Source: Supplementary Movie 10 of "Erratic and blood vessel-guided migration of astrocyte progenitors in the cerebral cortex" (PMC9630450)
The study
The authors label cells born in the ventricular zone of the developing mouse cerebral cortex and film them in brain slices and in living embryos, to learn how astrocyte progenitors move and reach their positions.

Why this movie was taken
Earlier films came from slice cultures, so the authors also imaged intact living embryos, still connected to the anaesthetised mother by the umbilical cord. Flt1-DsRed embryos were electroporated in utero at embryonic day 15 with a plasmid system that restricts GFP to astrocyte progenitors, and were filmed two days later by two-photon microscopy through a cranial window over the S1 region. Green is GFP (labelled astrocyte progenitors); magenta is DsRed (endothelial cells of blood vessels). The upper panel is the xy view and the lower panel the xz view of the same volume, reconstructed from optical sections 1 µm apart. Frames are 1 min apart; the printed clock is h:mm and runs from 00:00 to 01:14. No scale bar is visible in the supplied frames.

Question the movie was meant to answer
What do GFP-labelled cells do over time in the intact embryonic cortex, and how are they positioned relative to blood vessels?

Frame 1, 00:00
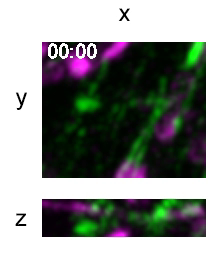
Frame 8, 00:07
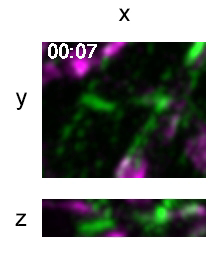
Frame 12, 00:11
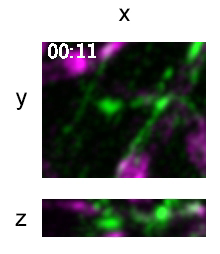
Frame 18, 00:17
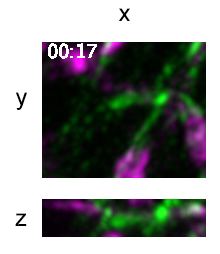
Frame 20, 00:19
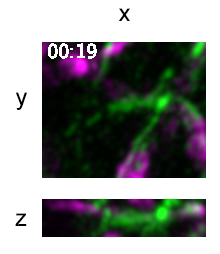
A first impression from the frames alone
A GFP arm overlapping weak DsRed is in place before the soma arrives, and the soma then merges into it. Seen: by frame 3 an arm points from the crossing back toward the still compact progenitor. In frames 7 to 15 it is pale where weak DsRed overlaps it. By frames 18 to 20 the soma has lengthened into it, forming one continuous rod. Inference: this may be the progenitor's own leading process, already anchored along a thin vessel, with the soma translocating into it. That would place the guidance decision before the visible step. Alternatively, a neighbour's perivascular process serves as a track. The background only asks about position relative to vessels, so the order process first, soma second is worth pursuing.

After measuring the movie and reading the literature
Migrating cell meets a waiting vessel-side process
In one event in one living mouse embryo, a faint green process lay beside a thin blood vessel from the first minutes of filming, and a migrating astrocyte progenitor crossed a dark gap, touched it after about 14 minutes and stayed there; whose process it was is unknown.

What cannot be tested comes first. Whether the arm belongs to the progenitor or to another cell needs a second colour, a membrane label or photoactivation, and raw stacks; none is available. This is one event in one movie, and 0 of 5 other movies repeat it.

The order described by the first reader is real. A faint green arm points from a bright crossing of processes toward the progenitor, clear from frame 2. After frame 1 its free end stays at x 129-141 until contact, while the soma's own front advances from x 99 to x 127. They first join at frames 14-15, somewhat earlier than the reader said, separate briefly in frame 17 at one threshold, and form a bright rod from frame 19 that lasts to the end. The motion jolt at frame 18 comes after contact.

Before contact the two look separate. The best green route between them is 8-31 in frames 1-12. Tissue without the soma gives up to 19, and the same route after the soma has left gives up to 26. Frames 9 and 12, at 31, exceed both, so I cannot call the gap empty. A nearby thin process scores 43-82 by the same measure, so a link that bright would have been seen. The depth view gives a similar gap closing by frame 15, and the soma rises toward the arm's depth.

Weak DsRed beside the arm is real: the soma is brighter in green yet has less red. The red and green ridges are offset by 2-6 pixels, so the arm lies next to or partly over the vessel strand. The paper's figure of this event shows the strand more strongly, with whitish overlap at 0:00.

The reader's preferred inference, that this is the cell's own anchored leading process, is possible but disfavoured: the soma's front closes the gap while the arm stands still, and the arm brightens toward the crossing. I favour a process of another labelled structure, at about 55%. That it guided the cell, or that a decision was made early, is untested.

In Movie 4 a leading process continuous with its soma advances along a vessel, the ordinary arrangement. Movie 5 shows attachment too coarsely in time. The in vivo movies 8, 9 and 11, sampled, show no comparable approach.

The paper already reports this event as attachment and vessel-guided migration, and its figure contains the overlap without comment. What remains is a small detail: in this one event, a green process was present before the cell came.

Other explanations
1. The progenitor's own leading process with the soma moving into it, about 27%. For: direction, later continuity, frames 9 and 12 above null, Movie 4 process-first movement. Against: gap otherwise at or near null in frames 1-11, and the soma's own front advances from x 99 to x 127 without reaching the static arm.
2. Coincidental meeting: both follow the same vessel without functional contact, about 13%. For: the red strand runs on upper-left past the arm; views are projections. Against: joined in both views for most of an hour.
3. Artefact of leakage, scaling or the jolt, about 5%. Against: channel comparison, contact before the jolt, and persistence.

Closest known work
Nearest, opened: PMC9630450 (the source). Same: this very event, reported as attachment then vessel-guided migration, plus leading process ahead of soma in slice (Fig. 3c). Left as new: only that a GFP arm was present beyond a dark gap before the cell arrived (1 event). Its Discussion cites Tsai et al. on OPCs with short leading processes moving on vessels; Tsai not opened.
PMC12563554 (passages opened): new neurons on vessels alternate leading process extension and somal translocation; adult neurons, own process.
PMC8583928 (passages opened): review of neuroblasts moving along vessels and using each other as substrate; adult neuroblasts.
PMC13542502 (abstract in search only, not opened): OPC migration helped by contact with neuroblasts.

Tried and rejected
Withdrawn from the first version: merger at about 18 min (contact is at frames 14-15) and the arm being widest at the crossing (width 9-12 px). The first null was too narrow; new nulls reach 19 and 26, and two of the first 12 frames still exceed them. Red depth peaks at the panel or search edge (rows 236 and 206) were discarded. Late soma tracking jumped to other puncta and was not used. Arm brightening after contact cannot separate GFP exchange from overlap. GFP conservation was not attempted on scaled display values.

